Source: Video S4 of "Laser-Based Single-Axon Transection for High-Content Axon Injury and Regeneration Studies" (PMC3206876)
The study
The authors use a focused picosecond laser (1.064 µm, 6 ps pulses, 5 to 7.5 nJ, 5 s exposure) to cut single axons of cultured RGC-5 cells, a retinal neuronal cell line given a neuron-like shape with staurosporine. They then film the cells for up to 26 h and track the cell bodies with custom software.

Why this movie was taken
It is one of several single-cell examples chosen to illustrate the range of responses to the cut. Unlabelled cells, transmission bright field, 37°C, low density on poly-D-lysine-coated glass; no fluorescent marker. Single panel. Images were taken about every 5 min; a clock in minutes is printed in at least some frames, with the cut at time 0 in the paper's plot of this cell. Text and arrows were added by the authors, including one marked "injury site". In the paper's Video S1 a blinking white dot marks the injury site and the software's cell-body track is drawn; the white dot and black dotted track here are probably the same. Scale not stated.

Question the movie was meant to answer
After its axon is cut by laser, what happens to the cut process, and what does the cell body do, over the following hours?

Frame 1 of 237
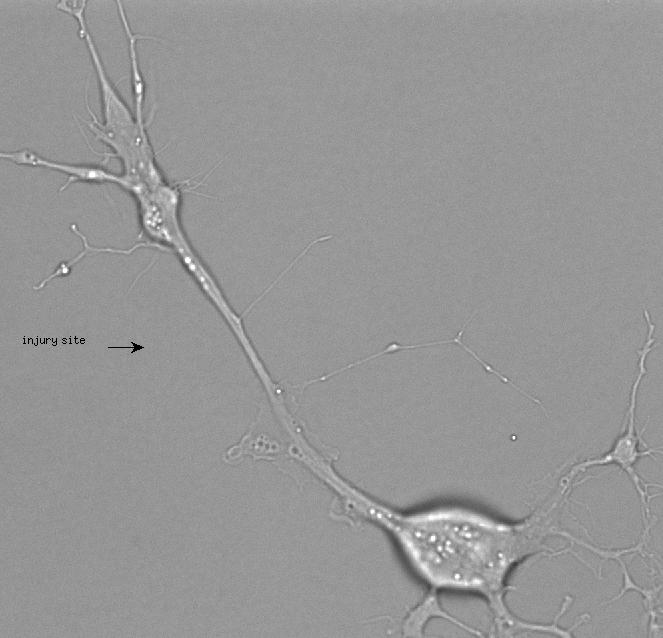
A single RGC-5 cell, pushed by staurosporine into a neuron-like shape, is supporting one thick main process, which the authors treat as its axon, and several finer branched neurites on the other side of the cell body. The rounded, refractile body is packed with granules, probably endosomes, lysosomes or lipid droplets, and it would supply protein and membrane to the processes. In neurites generally, microtubules bear the length and carry motor-driven cargo, while actin drives filopodia and growth cones at the edges. The row of bright granules inside the axon fits cargo in transit, though one frame cannot show movement.

Far from the body, the axon widens into a granule-filled swelling and splits into branches fringed with filopodia; this is probably a branch point of the same cell, though a second small cell is not excluded. Thin beaded side branches leave the shaft.

The laser cut will test whether the distal part survives without the body, and whether the stump seals, retracts or regrows. It will also test whether the body moves once it loses any pull from that adhesive arbor. For now the axon is straight, probably under tension, and continuous past the marked level, with no visible gap, so the cell appears uncut.

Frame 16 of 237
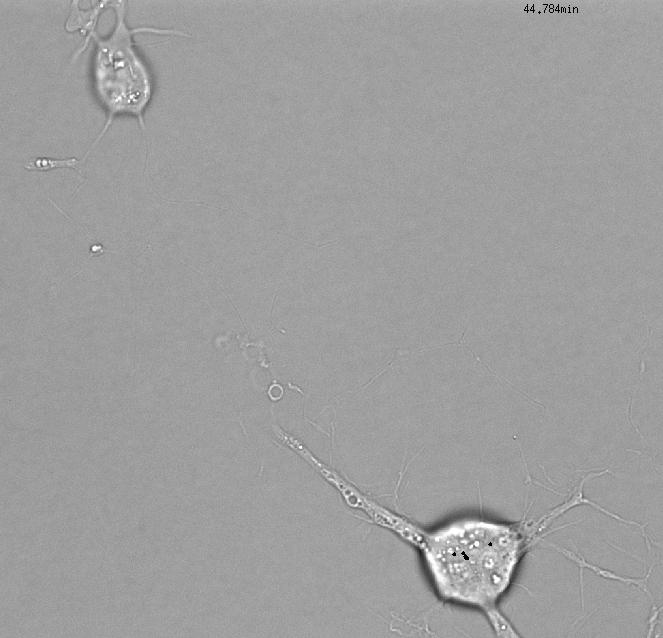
The laser has severed the axon, and both sides are pulling away from the cut. At 0 min the shaft near the injury is already thin and frayed, though soft focus adds to its faintness. By 21.3 min it has broken, leaving vesicles and thin remnants in the gap. The proximal stump then changes little, but the distal part keeps withdrawing to 44.8 min, about a quarter of its travel coming after 31.6 min.

The distal part does not fragment in place: it draws away from the cell body into a compact, granular mass, leaving beads and threads behind. Rounding this cell-like slightly strengthens the second-cell alternative, but an enucleated fragment could also contract this way.

The proximal stump shortens, tapers and fills with vacuoles. Neurites across the body are already thinned in the first image after the cut and withdraw further, leaving probable retraction fibres, so the response is cell-wide. Calcium entry probably loosens microtubules and drives actomyosin contraction, and the vacuoles may be membrane taken up during repair. The body becomes compact but barely moves and stays refractile, suggesting the stump has sealed.

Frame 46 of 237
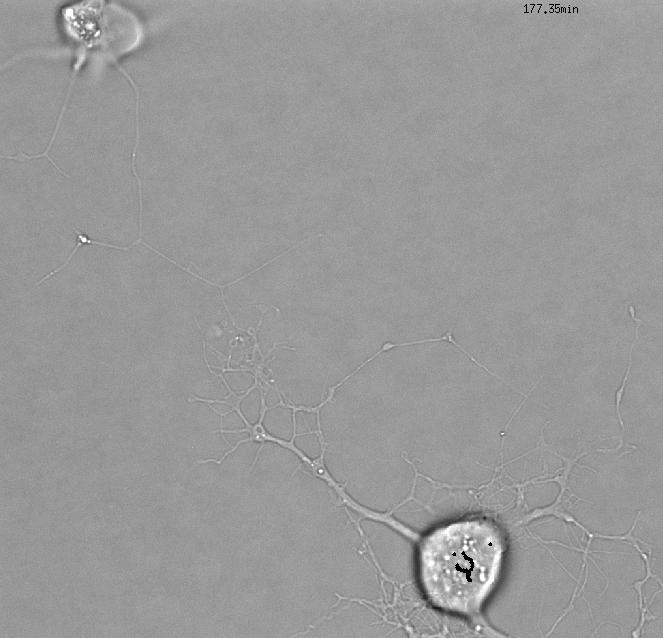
The cell has switched from retraction to regrowth. Sprouting from the stump tip starts around 80 to 88 min, while large vacuoles still fill its shaft, and accelerates after 130 min. The shaft becomes smooth and slim by about 110 min, which fits recovered membrane and cytoskeletal order. By 177 min a branched arbor covers the injury gap. The sprouts reach the ring-shaped remnant, which ends up drawn down to the stump tip. A looping branch thickens along a thread that was already faintly present, so new membrane and cytoskeleton are probably refilling retraction fibres.

Neurites across the body, most withdrawn near 66 min, also branch again, so recovery is cell-wide. The body drifts less than its own width.

The distal mass rounds further and bulges a smooth bleb beside its granules. By 155 min long branched threads reach from it back to the gap, but they follow fibres with the same branch point already visible near 58 to 67 min, so they are mostly refilled or re-tensioned, not freshly grown. This activity does not favour a second cell: in another cut cell of this study (Video S1) an isolated process also stays active for hours and then forms a similar bleb before it fails. The distal threads now look continuous with the outer arbor, although a true join cannot be shown.

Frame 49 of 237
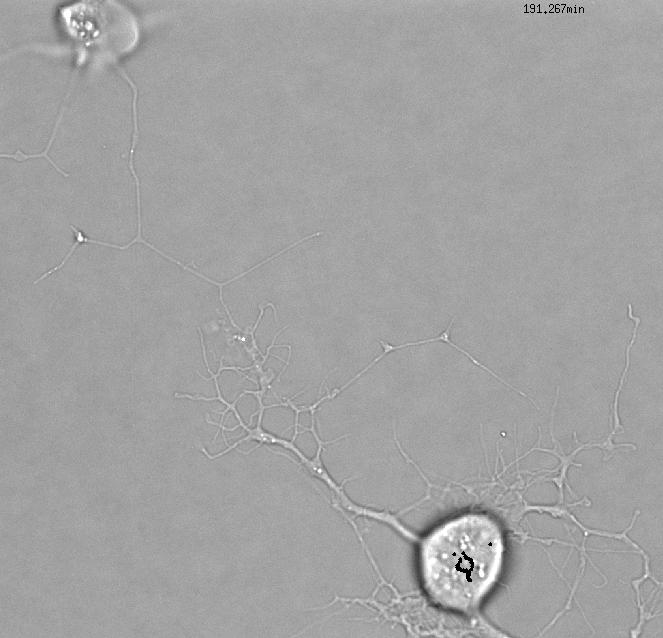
The cell is still rebuilding, now more by remodelling its branches than by covering new ground. Over these 14 minutes the stump's sprouts advance only slightly at the outer edge, but several branches thicken and curl. A ring-like vacuole at the stump tip is no longer distinct by 191 min, leaving granular cytoplasm, which would fit membrane being resorbed or reused.

Beside the body, the fine network changes almost frame by frame, and long straight filopodia stand out from it by 191 min. That speed points to actin assembly and disassembly. A fine thread from the looping branch had touched a speck lying on the glass, which was already there, unattached, before the cut; the thread now lets go of it, while the branch's own tip holds and reaches a little farther. On a long side neurite, a swelling slides inward and merges with the branch point, probably as membrane and cytoplasm are redistributed.

The body stays refractile and nearly stationary. A sprout now lies in line with the thread from the distal cell or fragment, but alignment does not show that they have joined.

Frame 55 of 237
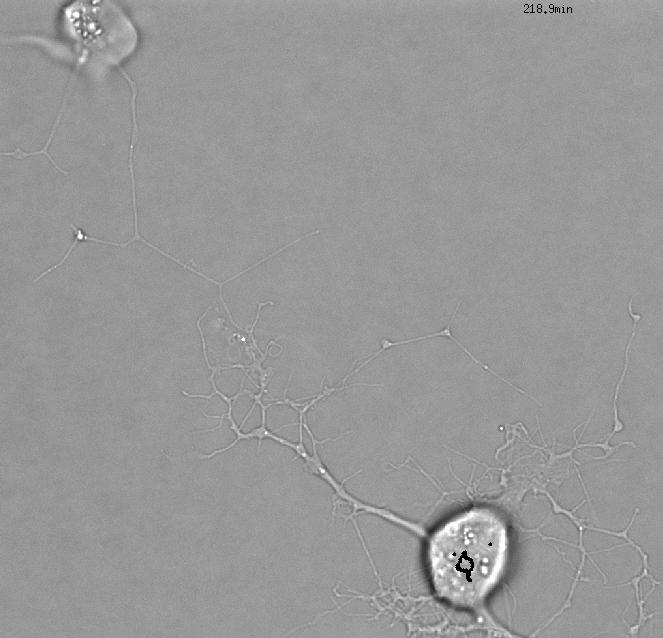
The cell is consolidating its regrown process under mild tension, with little gain in reach. The stump shaft slims and loses its bend beside the body, while its outer branch points hold. The body narrows and edges slightly away from the arbor, less than its own width. Attached sprouts pulling against the body, or pull from its other neurites, could explain this; cytoplasm moving out of the thick shaft could also help thin it.

Sprouts are still being exchanged: a fine one extends from the base of the looping branch by 219 min, one near the debris lengthens and bends, and the leftmost tip draws back slightly. Beside the body, a neurite tip curls into a loop, then opens into small branches, suggesting its growing end slips where adhesion is weak. The web behind it reorganizes faster, losing a stout link and raising a curled protrusion by 214 min.

The distal cell or fragment and its threads hold steady, so a join with the sprouts remains unproven.

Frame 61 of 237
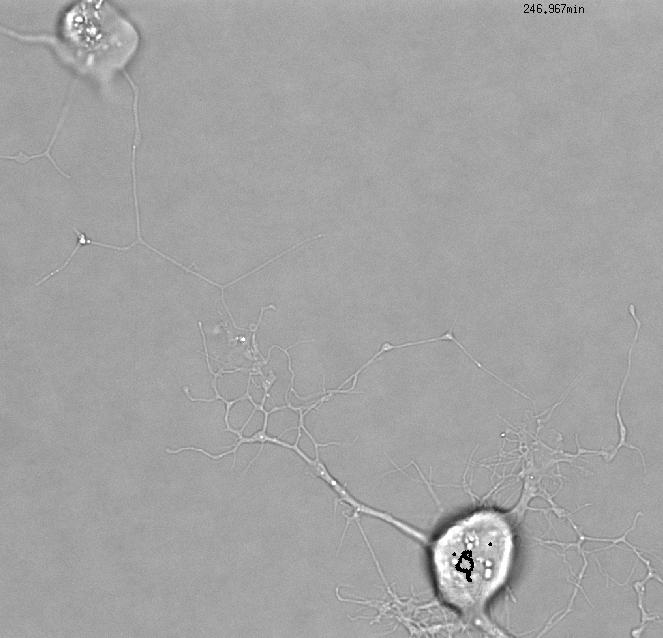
The cell is still exploring with short-lived sprouts while a few become lasting branches. Beside the body, the curled protrusion closes into small loops by 228 min, then gives way to a dense spray of filopodia. By 247 min a distinct stalk at the body's shoulder carries this fan. Membrane and cytoskeleton are probably being gathered into one neurite; inward spread of microtubules along the stalk would stabilize it, but they cannot be seen here. The fan's filopodia now reach the tip of the looping branch, restoring at least close contact where the fine thread was lost.

In the regrown arbor, a side sprout lengthens mainly by 233 min and then holds, while the curl near the debris becomes a long wavy process. By contrast, the fine sprout at the looping branch's base swings and shortens within minutes, as expected if it is actin-based and weakly attached.

The body and stump shaft stay nearly in place, so the earlier mild shift has not become migration. The distal cell or fragment remains stable.

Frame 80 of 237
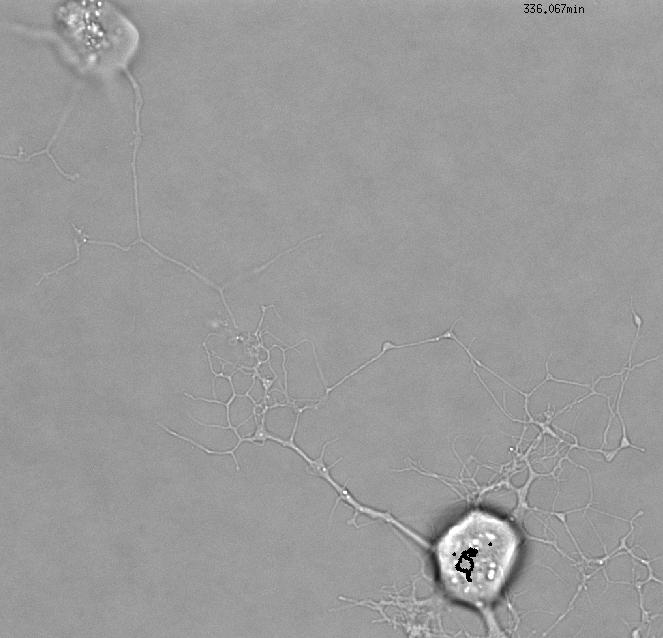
The cell is turning its burst of exploratory filopodia into fewer, thicker branches, now mostly beside the body rather than at the cut; how long they last cannot be judged yet. By 293 min the dense fan has opened into a mesh with thickened nodes, and a second root at the top of the body has joined it. Its links straighten between nodes, as expected if weakly attached filopodia are lost while anchored ones pull taut and fill with cytoplasm.

The looping branch loses loose sprouts near its base by 293 min, then gains a second strand to the mesh by 307 min, which strengthens the case for lasting contact. The body becomes angular at its neurite roots yet barely moves, suggesting pulls from several sides that roughly balance.

The regrown arbor mostly holds its reach while reshuffling fine links. The main distal mass and its threads are little changed, but a refractile bulb left on one distal side branch loses its sharp dark rim between about 284 and 294 min and becomes a few granules. This could be a local loss of volume control. A thread still runs from the distal part to the gap, with no proof of joining.

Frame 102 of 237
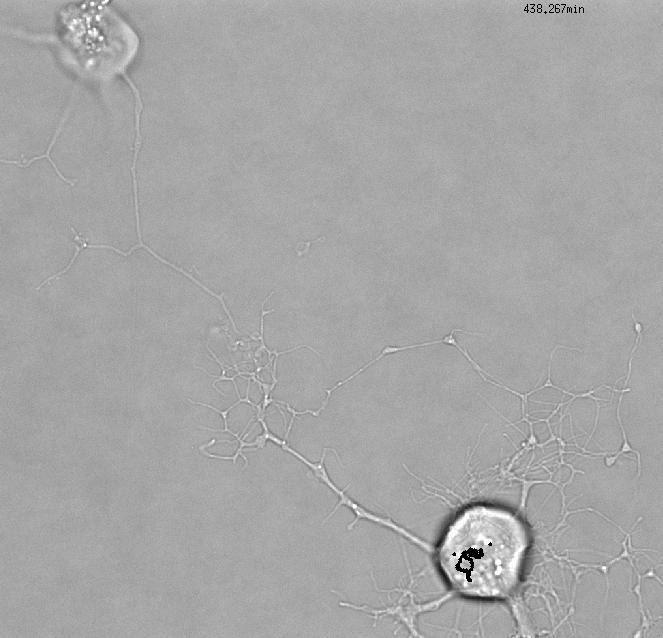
The cell is remodelling its processes without a net gain in reach, and branches that had thickened are reversible. Beside the body, the mesh links are thickest near 355 min, then thin and fray into fine filopodia. By 438 min the upper root has dispersed into filopodia, while the shoulder root stays as a slender, straight stalk. The earlier thickening was therefore probably transient filling with cytoplasm, without stable microtubules.

The outermost sprout of the injured stump draws back and curls by 355 min, and a long strand on the other side of the mesh withdraws its far reach between about 411 and 429 min. The looping branch's double link resolves into one strand, so that contact persists, although its base kinks, suggesting local slack.

The body becomes rounder as the lower neurite's root shifts sideways, probably from a changed balance of pulls, but it does not migrate. The distal cell or fragment and its threads stay stable.

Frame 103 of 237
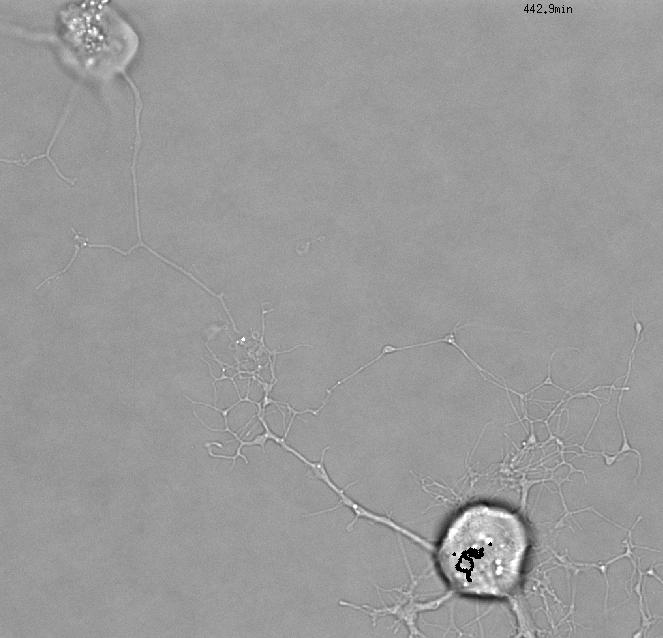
The cell is holding its main processes steady while turning over the fine filopodia along them. In under five minutes the stump shaft, the looping branch and the stalk at the body's shoulder keep their positions, whereas hair-thin protrusions shift, lengthen or shorten. That contrast fits a microtubule-supported core with a rapidly cycling actin fringe, although neither filament is visible here.

One fine thread, loose beneath the looping branch at 438 min, now appears as a straight strand between that branch and a mesh node. It has probably swung sideways and stuck, adding another contact. A side filopodium on the stump lengthens, and a faint straight thread now spans from near the stump's base toward the lower neurite. Meanwhile, two outer sprouts of the regrown arbor shorten slightly, so gains and losses remain roughly balanced.

The body and the distal cell or fragment do not visibly move, so this local exchange is not changing the overall pull on the body.

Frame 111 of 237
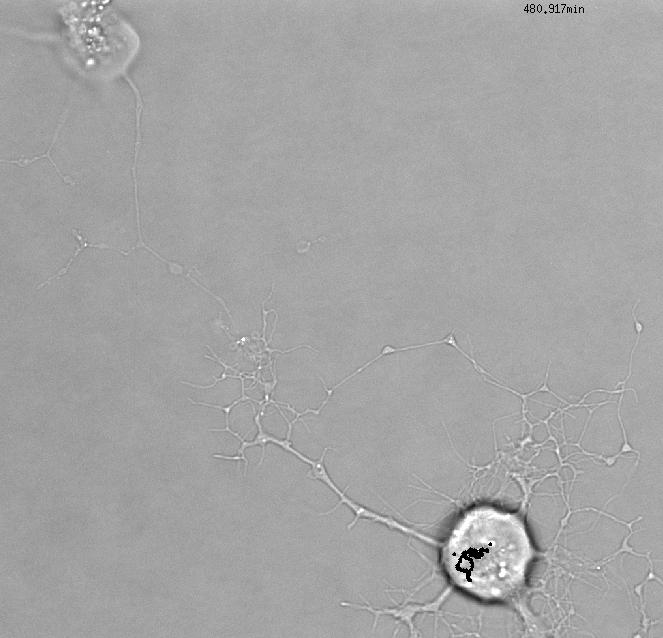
The cell is turning one of its exploratory roots into a broader branching platform while its overall reach barely changes. The stalk at the body's shoulder flares into a flat, triangular head from about 457 min. By 481 min this head feeds several arms, probably because actin-rich membrane is spreading there with cytoplasm delivered from the body. The looping branch keeps its link to the mesh. Gains are offset elsewhere: a swollen node on the side neurite disperses late in the interval. In the regrown arbor, a curled sprout opens, closes into a loop and ends up short and straight.

The body draws out a small pointed root on its far side and shifts only slightly away from the stump, which fits a modest local pull.

The main event is on the distal side, which begins to fail. From 471 min a swelling forms on the thread that runs to the regrown arbor, and by 481 min smaller beads dot other distal threads as well. Over the same minutes the smooth bleb loses about a third of its edge contrast, while the regrown arbor stays equally sharp. Beads on several threads at once fit failing volume control better than one moving packet. In cut sympathetic axons, calcium-rich swellings of this kind grow and rupture before the axon breaks up (PMC7508847); calcium is not reported here.

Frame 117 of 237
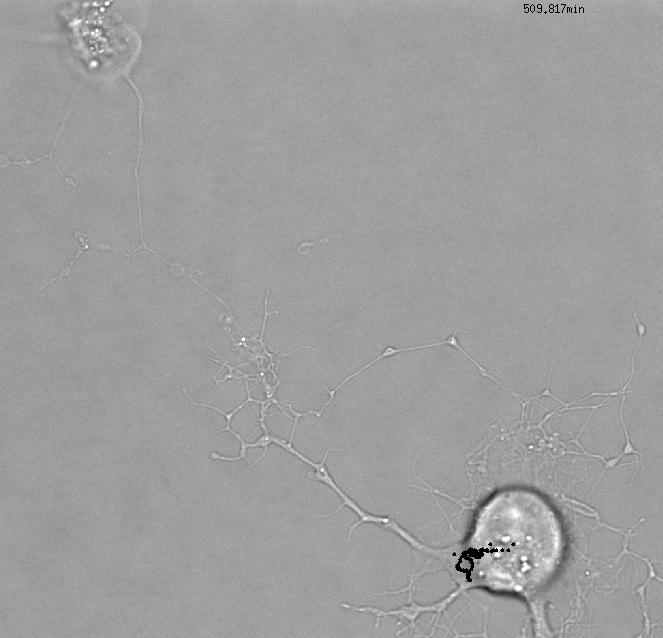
The cell body has begun to move away from the regrown stump, the clearest displacement since the cut. It shifts toward the mesh by about a third of its width, mostly after 490 min, and becomes slightly larger in outline and less sharply rimmed, so it may be flattening. The stump's branches stay anchored while its base is drawn out thin and its shaft kinks, suggesting that the body is moving rather than the whole process sliding.

The platform at the body's shoulder was transient: its stalk thins at 491 min and is gone by 496 min, probably retracted into the body or overrun by it. The inner mesh then turns into granules, frayed threads and a faint mottled area with straight streaks ahead of the body, while its outer links and the looping branch hold. This could be a mesh losing its supply, or a thin sheet starting to spread through it. Actomyosin contraction or pull from the remaining neurites could drive the move.

The distal thread to the arbor keeps its swelling and gains a rounded bead near the debris. Beads also persist on the other distal threads, with thin or broken stretches between them. This is spreading beading, so that side is probably degenerating, starting shortly before the body moved; one cell cannot show that the two are linked.

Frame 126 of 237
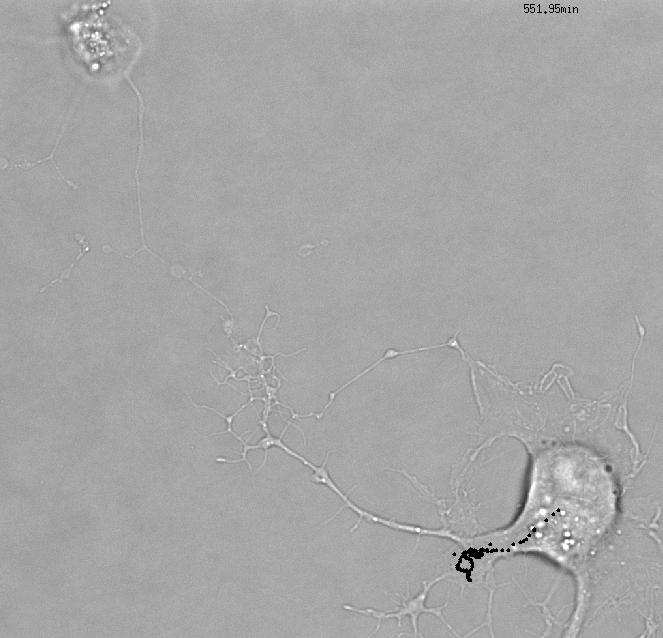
The cell body is now crawling toward the former mesh, led by what looks like a thin sheet of cytoplasm and still tethered to its regrown stump. It moves about two-thirds of its width in 42 minutes, turning obliquely toward the mesh. Ahead of it, arcs and spikes rise and fold along a faint, granular area, most clearly at 538 to 552 min, resembling ruffles on an actin-driven lamella. The sheet spreads through the remains of the inner mesh, so that breakdown was probably part of its spreading.

Behind, the body draws into a thick tapered tail that runs into the stump, whose kinks straighten while its branches stay anchored. The lower neurite now joins this tail rather than the rounded body. Smooth inward-curving edges form between these roots, fitting membrane and cortex under tension between adhesions. Front traction plus rear actomyosin contraction could drive this.

The looping branch keeps its contact at the sheet's edge. The distal beads persist, and the smooth bleb of the distal mass keeps losing its outline.

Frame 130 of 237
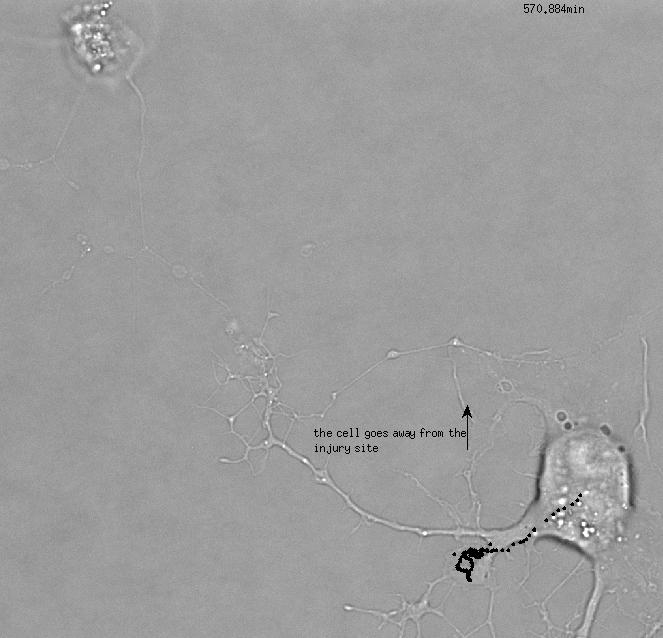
The cell body keeps crawling away from the injured stump, at a steady pace of about a quarter to a third of its width in 19 minutes, as the authors' label now says. The arcs and spikes on its leading sheet collapse by 557 min, and ring-like vesicles appear in their place. Several then travel back toward the body and look smaller and darker by 571 min. This fits macropinocytosis, in which folding ruffles trap fluid and membrane that is carried inward and may be recycled; without a fluid tracer, that remains probable.

Behind, the stump's branches stay anchored while its shaft straightens and the thick tail lengthens, so the body is still pulling against them. The fine web at the tail narrows into a branched strand left standing on the glass, probably a retraction fibre. The looping branch persists, sending strands along the sheet's edge and, from 566 min, a fresh thread from its node.

The distal threads look fainter, but softer focus prevents reading this as degeneration.

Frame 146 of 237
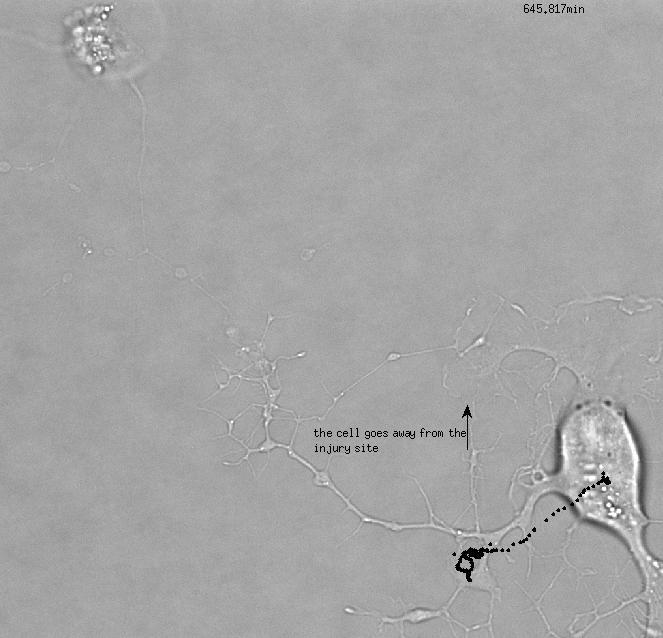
The cell body's crawl is slowing almost to a stop while its leading sheet keeps working. It advances only about a third of its width in 75 minutes, and the track bunches up by about 620 min, so the steady pace I described did not last. The body narrows into a spindle between the sheet and a thick lower process, as expected if opposing pulls now nearly balance.

Ahead, ruffle-like arcs appear farther out from about 622 min, so stalling is probably not from lost actin protrusion. A ring-like vesicle travels along the sheet's edge toward the body and shrinks, supporting macropinocytosis.

The looping branch's node is drawn toward the sheet and kinks, though contact persists. By 646 min the straight tail to the stump has bowed, its root lies higher on the body's flank, and small looped protrusions grow there. This suggests locally relaxed tension; the stump's branches remain anchored.

The distal cell or fragment has now lost most of its smooth bleb, leaving a granular mass that tapers into its process, while the beads persist on its threads. The threads look fainter, partly from focus. In another cut cell of this study (Video S5), the cell body dies leaving a similar granular mass and beads.

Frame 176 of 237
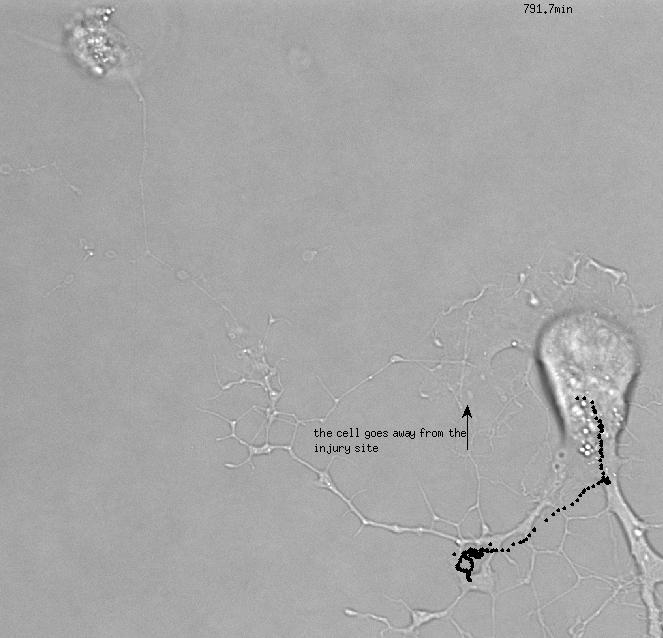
The cell body is crawling again, so its near-stop was a pause before a turn rather than an arrest. It now heads more directly toward the ruffling edge, covering about one body width in 146 minutes, and its front gains on that edge. It becomes club-shaped, broad ahead and tapered into the lower process, while its large refractile vacuoles stay at the rear. This fits forward traction with actomyosin squeezing behind.

The tether to the stump first straightens again and loses its small loops by 670 min, consistent with renewed pull. Its root then slides to the body's rear, and from 766 min it thins into a faint, vesicle-studded trail. Cytoplasm may be leaving it for now; a thin membrane link could remain. The stump's main branches hold without visible beading, but the fine sprouts between them become fewer, so the arbor is being pruned to a coarser frame.

Curled protrusions beside the looping branch peak near 694 min, then disperse.

The distal mass stays granular with little of its bleb left. One of its threads has lost its inner stretch while the pieces beyond it stay visible, which points to real breakage; the thread toward the gap remains traceable, so not all earlier fading was loss.

